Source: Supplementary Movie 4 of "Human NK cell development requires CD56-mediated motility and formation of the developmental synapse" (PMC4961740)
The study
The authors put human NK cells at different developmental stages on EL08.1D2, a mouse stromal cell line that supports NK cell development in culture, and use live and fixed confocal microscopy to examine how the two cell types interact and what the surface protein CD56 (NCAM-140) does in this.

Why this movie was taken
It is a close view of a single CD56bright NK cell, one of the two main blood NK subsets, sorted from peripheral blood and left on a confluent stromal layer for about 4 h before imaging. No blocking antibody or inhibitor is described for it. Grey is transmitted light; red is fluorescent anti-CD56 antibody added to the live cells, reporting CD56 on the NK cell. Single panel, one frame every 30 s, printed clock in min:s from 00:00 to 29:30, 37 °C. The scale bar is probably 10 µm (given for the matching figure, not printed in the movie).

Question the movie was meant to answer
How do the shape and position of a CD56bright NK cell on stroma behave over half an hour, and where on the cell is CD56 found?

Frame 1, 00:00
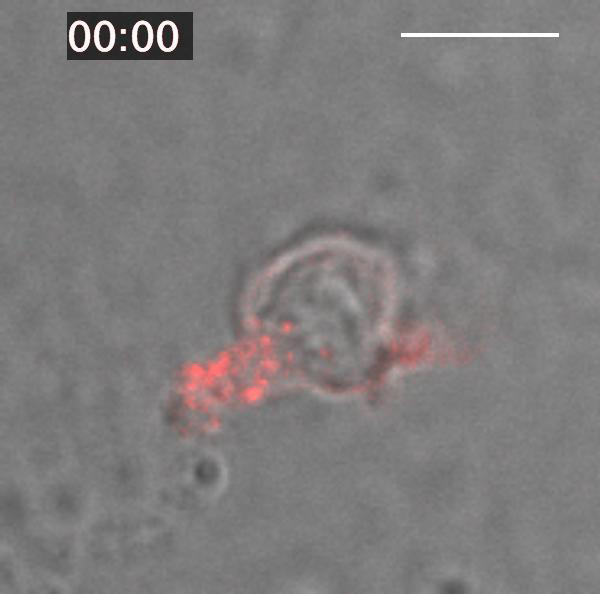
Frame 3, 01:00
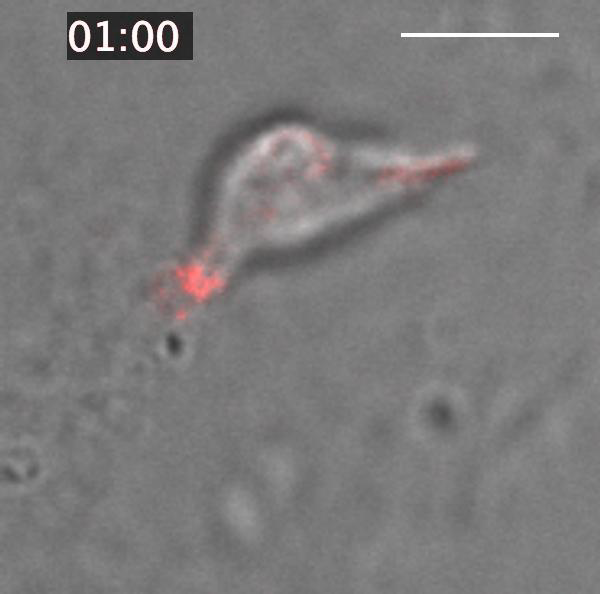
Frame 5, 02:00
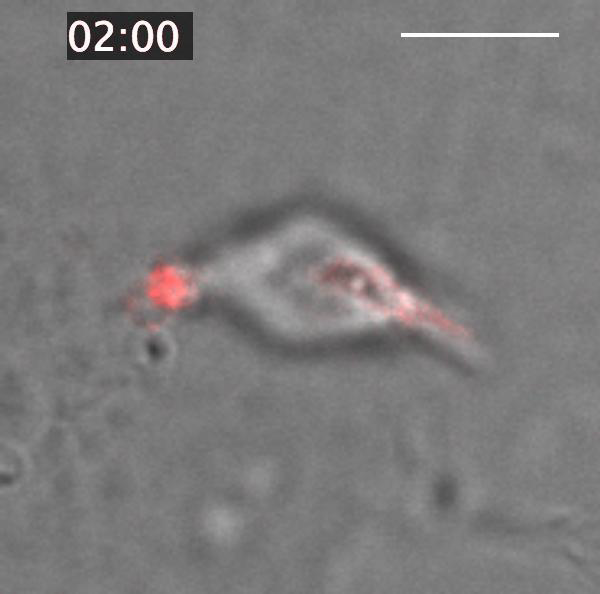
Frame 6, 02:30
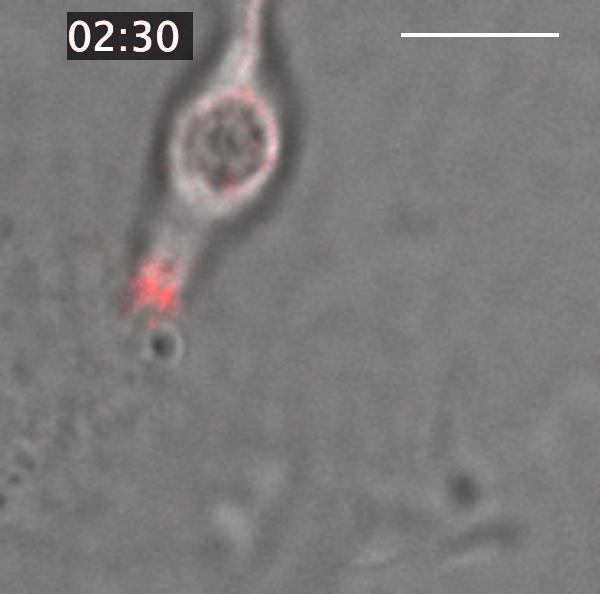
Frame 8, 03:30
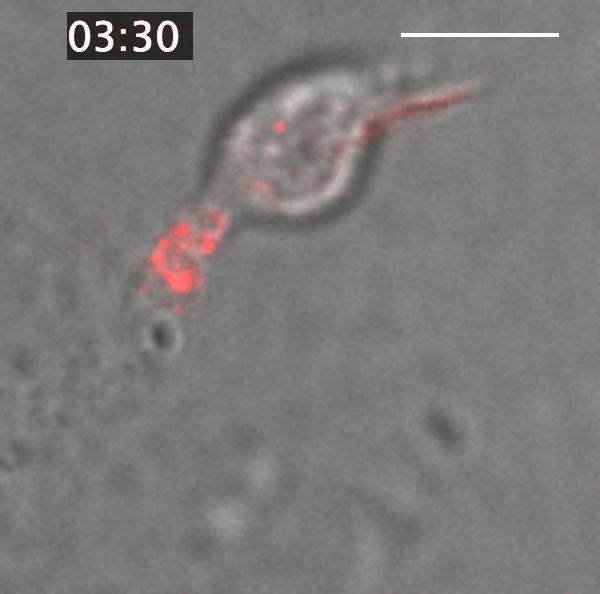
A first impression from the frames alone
Reversed crawling: body and front move and fail while the uropod-like rear stays at one stromal site for half an hour. Seen: the body pivots by up to about 180° and moves 10-20 µm between frames, while the visible rear stays within a few µm of one granule. At 05:30, 17:00 and 23:30 the body is drawn back to the rear. Established: in ordinary lymphocyte crawling the rear detaches and follows the body. Inference: the strongest adhesion is at the trailing pole and the front is the weak partner. The cell may be docked at a niche-like site, held by a stuck uropod it cannot release, or tethered to a local stromal structure. The background does not predict a single persistent foothold.

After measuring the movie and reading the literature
Immune cell stays anchored by its tail
In one filmed human natural killer cell the tail stays within a few micrometres of one area of a supporting cell for half an hour while the body swings around it, which is the tethering the authors themselves report from this same movie.

What cannot be tested comes first: the movie has no force, integrin or depth information, and one frame per 30 s. Attachment, its strength and its cause are therefore inferred. One cell shows the behaviour; one other CD56-positive cell in the same field does not.

A crawling lymphocyte normally brings its tail, the uropod, along behind. Here the tail stays. With an unrestricted search in 59 of 59 measured frames, the CD56-rich tail has a median distance of 3.0 µm from its mean position and a largest step of 4.8 µm; two other landmarks and the mean of three give the same answer. The body meanwhile steps a median 4.2 µm, up to 14.6 µm, and points in every direction. The passing cell carries its CD56 signal about 31 µm in two minutes; the tethered tail never exceeds 9.7 µm in that time.

Several measurements go against the first reader's wording. Only 7% of body steps exceed 10 µm. The granule is identifiable for 23 min, not 30, and the tail lies 3.5-7.9 µm from it. Tail and granule slide together; the granule's net shift is 3.8-5.2 µm depending on the landmark. After 23:00 the tail is looser, stepping 3.0 rather than 1.3 µm. At 17:00-17:30 and 23:00-24:00 the body flips while the tail does not jump, but brief release is not excluded.

A tether through the uropod-like pole is the best reading. Whether this is a docking site or a uropod that cannot be released is open. The imaging antibody is a live rival, because CD56-blocking antibody increases arrest, although the passing cell in the same dish crawls freely. Other movies are mixed: 1 of 5, an NK92 cell, looks alike by eye. A CD56bright cell in Movie 1 carries its knob along. The Movie 7 file is confounded, since its cell matches the anti-CD56 panel of Fig. 7a rather than its mIgG label.

The paper already makes this point from this movie: firm adhesion, a contact named the developmental synapse, and almost 360° rotation of a cell 'tethered by its uropod', contrasted with ordinary lymphocyte migration, with the contact's molecules in Fig. 3. A later paper ties NK-stroma tethering to CXCR4 and integrins. Only a weak, one-cell slide of the foothold is left unreported. Low interest.

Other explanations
(1) Mechanism under the tether: uropod the cell cannot release rather than a chosen docking site. Not separable here; about 0.3. The authors say uropod and synapse are hard to distinguish.
(2) Imaging antibody: anti-CD56 was added 15 min before imaging and could cap CD56 or promote arrest. For: CD56-blocking antibody raises the arrest coefficient (Fig. 4b), although that is another antibody (Millipore anti-NCAM) than the imaging clone; no unlabelled version of this cell exists. Against: the passer-by in the same dish crawls freely, and an NK92 cell in Movie 5, filmed without visible red label, holds a knob. About 0.15 as main cause.
(3) Unattached rear drifting with the granule: the shared slide (r=0.86) keeps it open; the step correlation of 0.07 and the rear staying put through body flips speak against it. About 0.07.
(4) Release and re-attachment between frames: no jump above 4.8 µm, but not excluded. About 0.1.
(5) Stage or crop drift, or the search window: excluded by three landmarks and an unrestricted search.

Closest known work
PMC4961740 (opened): same cell, same movie, same claim of uropod tethering with rotation and the same contrast with ordinary crawling. Left as new: only the measured 4-5 µm slide and late loosening of the foothold, in one cell. PMC13564093 (opened at passages): CXCR4 regulates integrin-mediated tethering of NK cells to stroma; CD34+ cells stay anchored >1 h with ongoing protrusion and little translocation; cites HSPC magnupodia; differs in cell stage and in not measuring rear position in the passages read. PMC13694715 (not opened; abstract): loss of GPR84 gives flawed uropod detachment from vessel walls. PMC2965768 (not opened; abstract): T cells contact targets preferentially by HIV-1 Gag-bearing uropods.

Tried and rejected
First granule tracker latched on to the cell rear; a second lost the blob after frame 49; both replaced. First body mask missed out-of-focus bodies, replaced. Rear search limited to 9 µm could have forced confinement: repeated without limit, unchanged. Granule positions after frame 47 discarded, no granule visible. Step-by-step pulling of the granule by the cell: not supported (r=0.07). My earlier use of Movie 7 as a clean repeat is withdrawn after Fig. 7a.

